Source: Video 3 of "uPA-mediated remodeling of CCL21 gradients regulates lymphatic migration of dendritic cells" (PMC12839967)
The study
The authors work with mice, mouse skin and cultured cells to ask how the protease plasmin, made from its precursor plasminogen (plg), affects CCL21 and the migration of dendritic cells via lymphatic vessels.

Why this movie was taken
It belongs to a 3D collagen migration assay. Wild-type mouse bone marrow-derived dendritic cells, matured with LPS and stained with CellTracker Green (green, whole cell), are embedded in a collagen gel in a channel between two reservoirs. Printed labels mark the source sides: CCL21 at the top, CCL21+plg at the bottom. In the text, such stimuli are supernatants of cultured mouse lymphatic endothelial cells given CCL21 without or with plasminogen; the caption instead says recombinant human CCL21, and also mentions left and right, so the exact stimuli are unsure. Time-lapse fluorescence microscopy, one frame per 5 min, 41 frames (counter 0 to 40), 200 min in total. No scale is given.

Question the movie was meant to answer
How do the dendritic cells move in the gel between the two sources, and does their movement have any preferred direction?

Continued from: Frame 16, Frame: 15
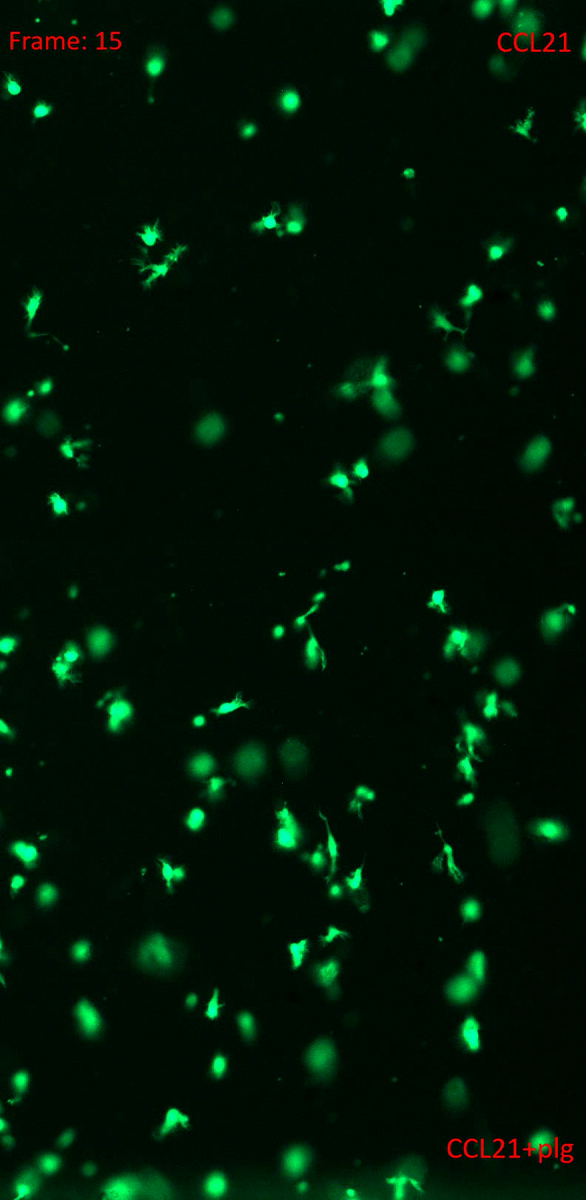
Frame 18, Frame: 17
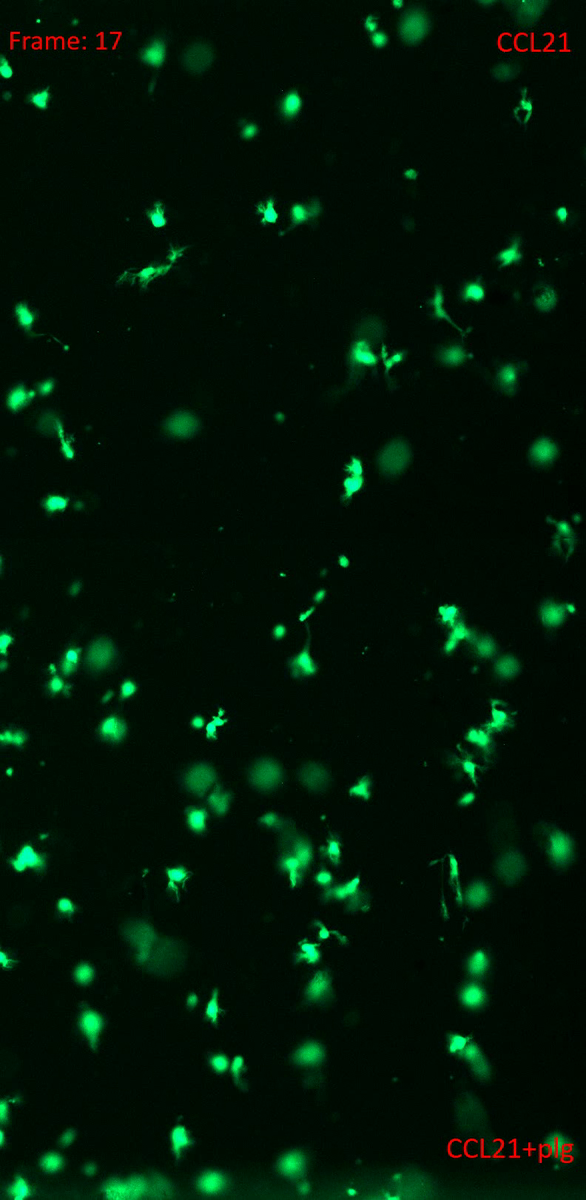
The dendritic cells keep parting toward their nearer source, but front extension, rear release and body advance stay only loosely coupled. Below mid-gel, the formerly fanned cell moves its body toward CCL21+plg behind a broad triangular front, while its anchored tail thins to a thread. Farther aside, the long-fingered cell advances as two nearly parallel strands, probably following separate collagen pores. Another lower-half cell draws in its long tail yet barely moves, so contraction alone again fails to carry it forward.

Near CCL21, the previously stationary branched cell pulls its body toward that source with a straight tail behind, suggesting one branch became the front. Another tailed cell stalls and shifts sideways while its tail tip stays fixed, so an anchored rear may be holding it.

In the lower half, one bulky body resolves into two that part in opposite directions; they were probably overlapping cells, so headings there are not uniform.

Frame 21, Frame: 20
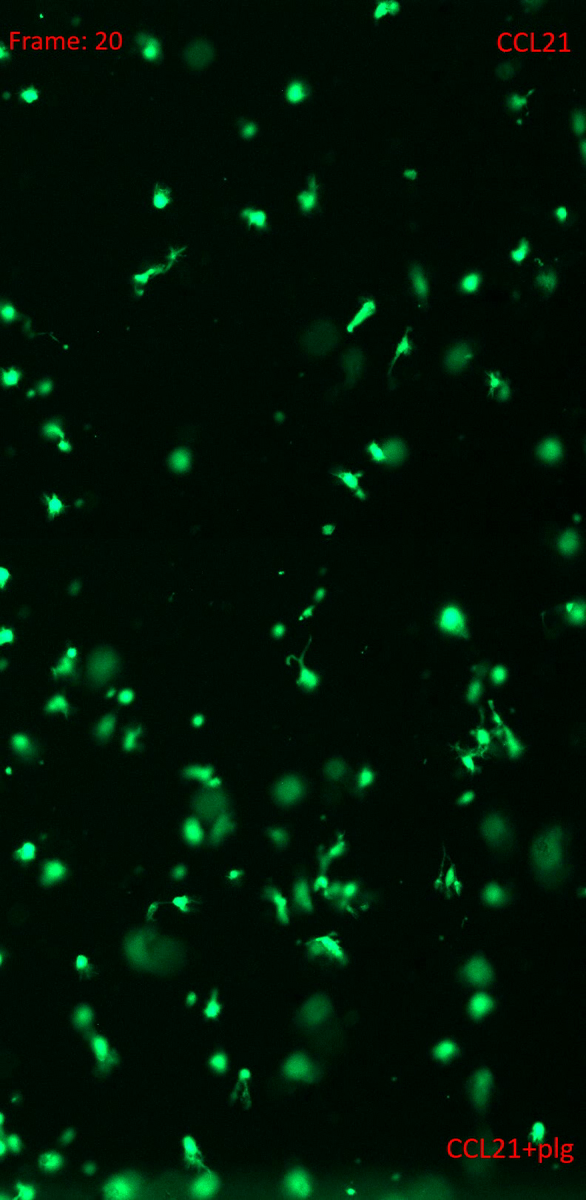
The dendritic cells keep parting toward their nearer source, but stable fronts produce steadier progress than long protrusions do. In the lower half, a small cell with short fingers ahead of its body advances toward CCL21+plg by about a body length per frame. A spiky neighbour instead throws out a thin, hooked process sideways within five minutes while fingers fringe its opposite side. Two competing fronts probably leave it moving slowly. The cell with two parallel strands shortens into a compact fork without clear advance, so probing two pores did not pay off here. Below mid-gel, the thread-tailed cell moves only slightly onward as its tail shortens and bends, suggesting partial release.

Near CCL21, a compact cell becomes a slender rod and advances toward that source, with its tailed companion alongside; another steps sideways and slightly back. In mid-gel, a two-lobed body resolves into two cells, one moving away toward CCL21, most likely another brief contact rather than division.

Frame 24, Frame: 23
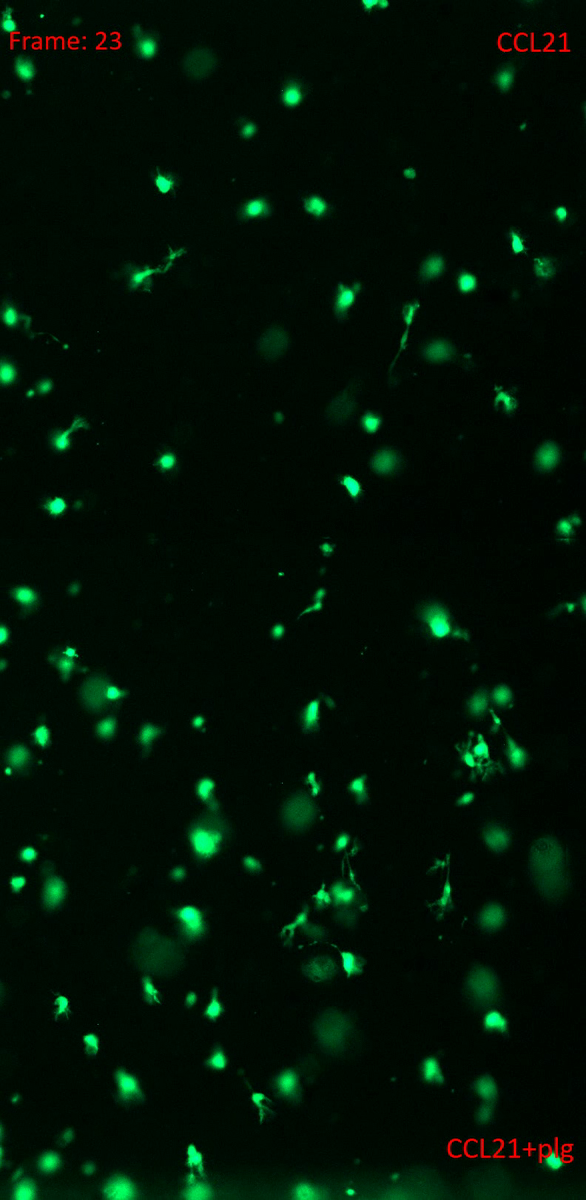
The dendritic cells still part toward their nearer source, and rear release is again followed by advance where a front is set. Below mid-gel, the thread-tailed cell withdraws its tail within five minutes, briefly pushes a side process, then carries its body toward CCL21+plg. The compact forked cell now advances as well, with fingers ahead and a thin strand behind; I judged its probing unproductive too early, because the body simply followed later. A ragged cell moves the same way, leaving a beaded thread off to one side, probably a tail still caught in the collagen.

The spiky cell retracts its hooked sideways process over ten minutes and shifts only slightly toward CCL21+plg, so that front lost, although overlapping neighbours blur its final shape.

Near CCL21, the tailed companion advances while its tail tip stays put, stretching the tail again. Just on the CCL21 side of mid-gel, one cell leaves a defocused neighbour toward CCL21 while another shifts sideways, so headings are mixed there, whereas cells below mid-gel mostly move toward CCL21+plg.

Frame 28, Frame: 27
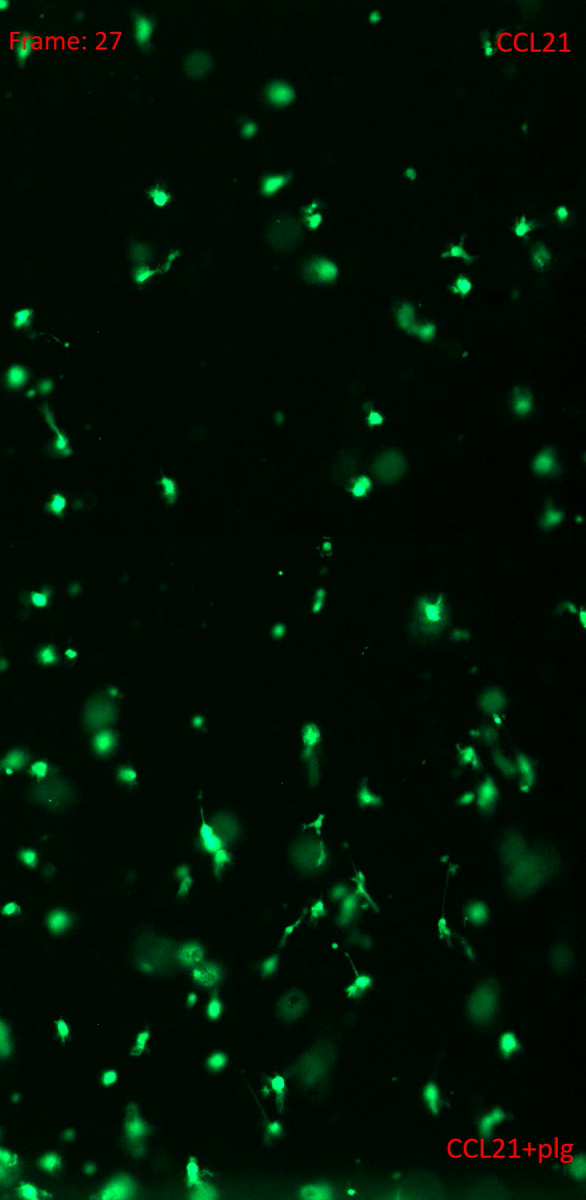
The dendritic cells in the lower half keep moving toward CCL21+plg, several with bodies outrunning their tails. The long-fingered cell, the one that had shortened into a compact fork, now trails a straight thread from a knob that has barely moved in 20 minutes, while a process extends ahead. Another cell nearer that source also advances on a fixed tail tip. A different forked cell in the crowd stretches into a beaded strand reaching a spiky neighbour, through contact or overlap.

The ragged cell first draws in part of its sideways thread, then keeps the bead at its tip fixed while its body moves on, so the tail is probably caught in the collagen. At the end a gap separates bead and thread, but a strand too thin or out of focus is as likely as a tear.

Near CCL21, headings are less uniform than before: several cells step toward it, but others stall or shift sideways, and the tailed companion withdraws its tail with no net advance. The pull there may be weaker or patchier than I implied, or the most responsive cells may already have left over that edge. The crowded spiky group resolves into several cells, so some of the fringe I assigned to one cell probably belonged to neighbours.

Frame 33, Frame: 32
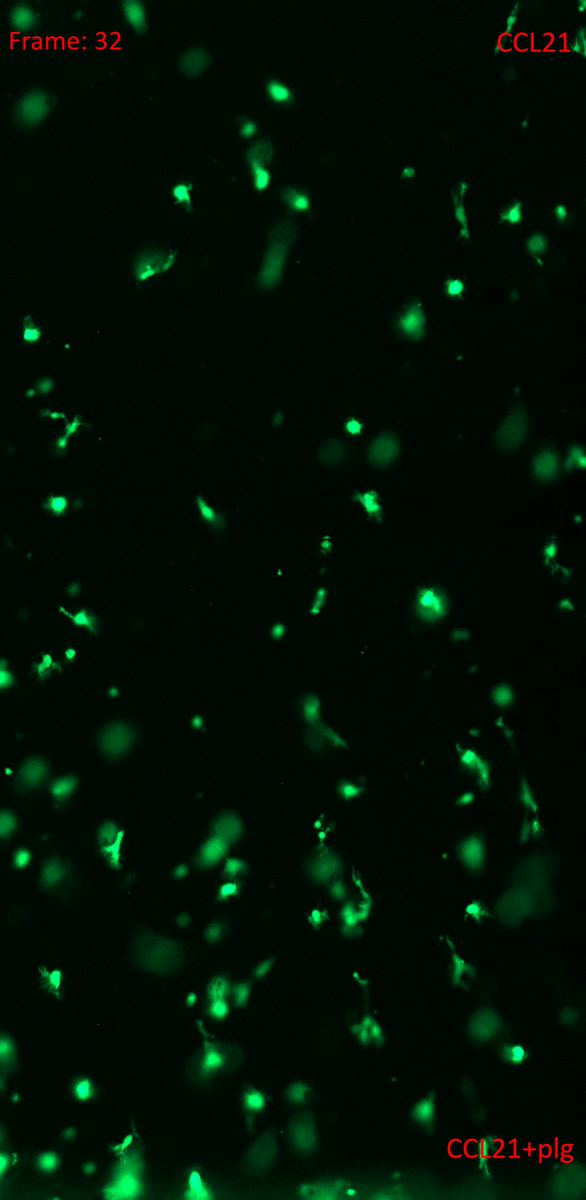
The dendritic cells nearer CCL21+plg mostly keep advancing toward it, and rear release lets two long-anchored cells catch up with their fronts. The long-fingered cell stretches its thread for about 20 minutes from a nearly fixed knob, then withdraws most of it within five; contraction probably overcame the hold in the collagen. A small bead stays exactly at the old anchor, probably a torn-off tail tip. A nearby cell, also held by its tail tip, frees it and moves on. On the same side, another body advances and draws out a long new tail.

Near CCL21, headings remain mixed, but a branched cell first sends a long front toward that source, then pulls its rear in behind. Another cell loses its thin thread while the end bead stays put, probably a torn-off tail fragment.

The forked cell's strand and spiky neighbour separate within five minutes, so their link was brief contact or overlap. A branched process nearby becomes a stationary cluster of beads, perhaps fragmentation, although a deeper cell obscures it.

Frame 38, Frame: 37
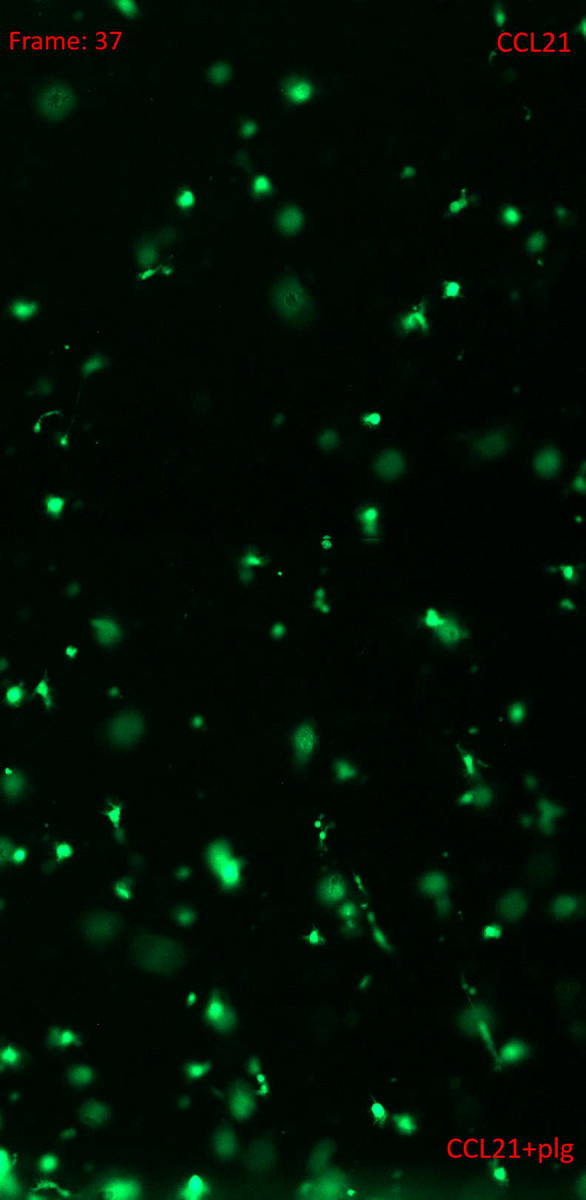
The dendritic cells in the lower half still mostly head toward CCL21+plg, though less uniformly, with about seven in ten clear steps going that way. Leaving a tail behind may be an alternative to retracting it. One cell's thread thins out within ten minutes while its body, now compact, steadily covers about three body lengths; a short streak stays where the tail tip lay, probably a torn-off fragment. A second cell withdraws its tail within five minutes yet hardly moves, and a third, farther aside, collapses a long thread around its leading end. Release alone still does not ensure progress. A spiky cell advances for about 15 minutes, then stalls, perhaps re-probing pores.

In the CCL21 half, a branched cell's body moves obliquely toward CCL21 on a lengthening thread whose bead remains fixed; a curved process is left behind. Headings are not uniform: one mid-gel cell moves toward CCL21+plg, while a lower-half cell edges toward CCL21. The bead cluster keeps its pattern throughout, consistent with inert fragments.

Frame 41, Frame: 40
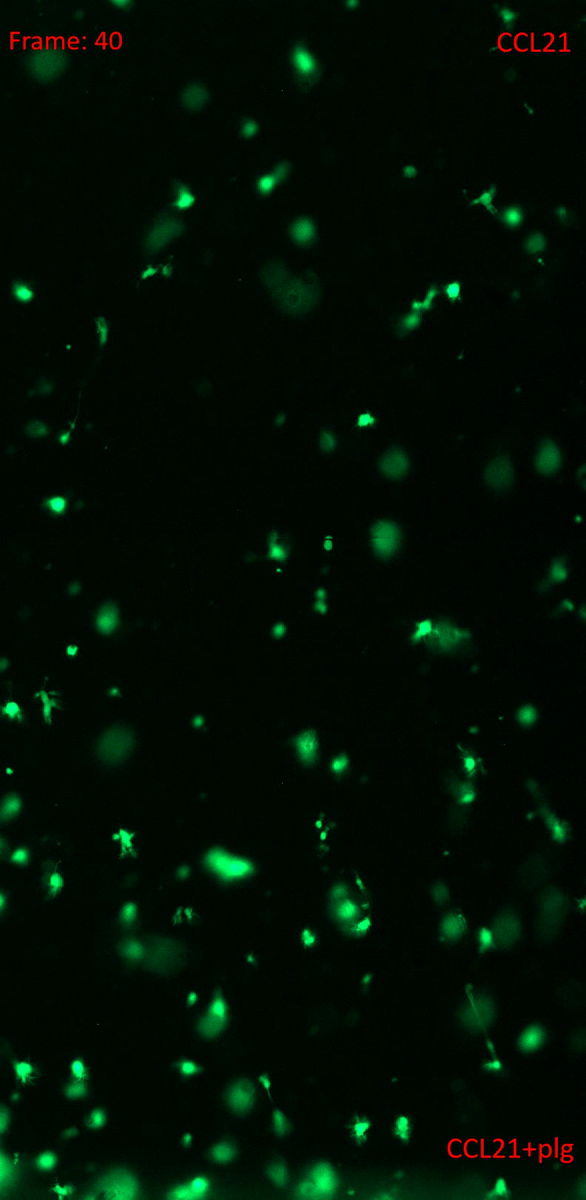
The dendritic cells are still migrating at the end, with new fronts forming as others fail. In the lower half, a compact cell spreads a ragged fan within five minutes, concentrates its fingers toward CCL21+plg, and then advances about a body length with a thin tail behind, so probing pores probably resolved into one front. Nearer that source, a stretched cell first extends toward it, then draws back its leading end as its cytoplasm gathers there. The tail knob holds, so that advance fails.

In the CCL21 half, the body on the lengthening thread keeps moving toward CCL21 from its fixed bead. The curved process beside it curls up, and a blurred round body appears in its place, so it probably belonged to a neighbour rather than being left behind. The few other cells that move near CCL21 mostly take small steps toward it.

Over 200 minutes, the cells mostly moved toward their nearer source, more persistently toward CCL21+plg. Fewer cells step clearly now than at the start, and even in the lower half about a quarter of the clear steps lead away from CCL21+plg. That fits opposing cues, but uneven loading and cell crowding leave an overall preference unproven.

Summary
LPS-matured dendritic cells crawl through collagen in a way that fits amoeboid migration. Fronts probe the mesh, one becomes dominant, the body follows and the rear releases. In other work, actin drives the front, actomyosin contraction drives the rear, and CCR7 sensing of CCL21 biases direction; none of these was imaged here.

At 0 min many cells were branched, with no common heading in their shapes. Within the first ten minutes they already split: near CCL21 every clear step led toward it, and in the lower half nearly nine in ten led toward CCL21+plg, while some round cells stayed fixed. Mid-gel cells mostly joined the CCL21+plg-bound group early on; mixed headings lay in the lower part of the CCL21 half. Advance was intermittent: at about 60 min one cell withdrew its tail and stayed in place, whereas around 75 min another withdrew its tail and moved on. From about 115 min headings near CCL21 became less uniform, as cells thinned out there. The lower half kept its heading longer, falling from about 90% of clear steps near 110 to 135 min to about 70 to 75% at the end. The share of clear steps fell from about 59% in the first 50 min to 37% in the last 50, but cells were still forming and losing fronts at 200 min.

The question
The movie answers this partly. The cells move individually and intermittently, and most movers head toward the nearer source. This is clearest in Frames 0 to 10. Fixed round cells in both halves rule out simple gel drift. Close to each source the early bias is equally strong, 95 to 100% of clear steps, with similar step sizes. The difference is reach and duration: the divide between headings lies about two-fifths of the way from the CCL21 edge of the view, so more of the gel is drawn toward CCL21+plg, and for longer. In other work, full-length CCL21 makes a steep, short-range gradient in collagen while a tailless form spreads farther (PMC9234131), and plasmin can make such a form (PMC8558179). A farther-reaching cue on the plg side would fit.

A preference for that side is not established. More cells began in its half, crowding could push cells outward, and the view may not be centred between the sources. Responsive cells leave over the CCL21 edge, which could make the remaining ones look undecided. There is no source-free or plasminogen-only control, the stimulus is uncertain, and neither CCL21 nor plasmin activity is visible.

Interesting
1. Tail release and body advance are only loosely coupled (Frames 13, 15, 32 and 37). A stable front may be needed to turn rear contraction into progress. I am fairly confident of the pattern, less so of the cause. Actin and myosin reporters, with and without ROCK inhibition, would test it.

2. Some cells leave beads or streaks where tails were anchored. Three stay put to the end after the cell or its thread has gone (Frames 32 to 40). These could be torn fragments or migrasome-like remnants, or tails still joined by strands too thin to see. Confidence is moderate; a bead that looked detached in Frame 27 proved still attached, since it later left with its tail. Membrane labels, tetraspanin markers and integrin blocking, imaged in three dimensions, could separate these.

3. Fewer cells are sharp late on and many are large and blurred (Frames 23 and 40), yet several fixed round cells stay bright and in focus. Migrating cells may be leaving the focal plane, so movement along depth is being missed, and part of the late slowing may only mean that movers left while still cells stayed. Confidence is moderate; dimming of the dye, focus drift or a tilted gel could contribute. Confocal stacks with fixed beads and full tracking would show it.

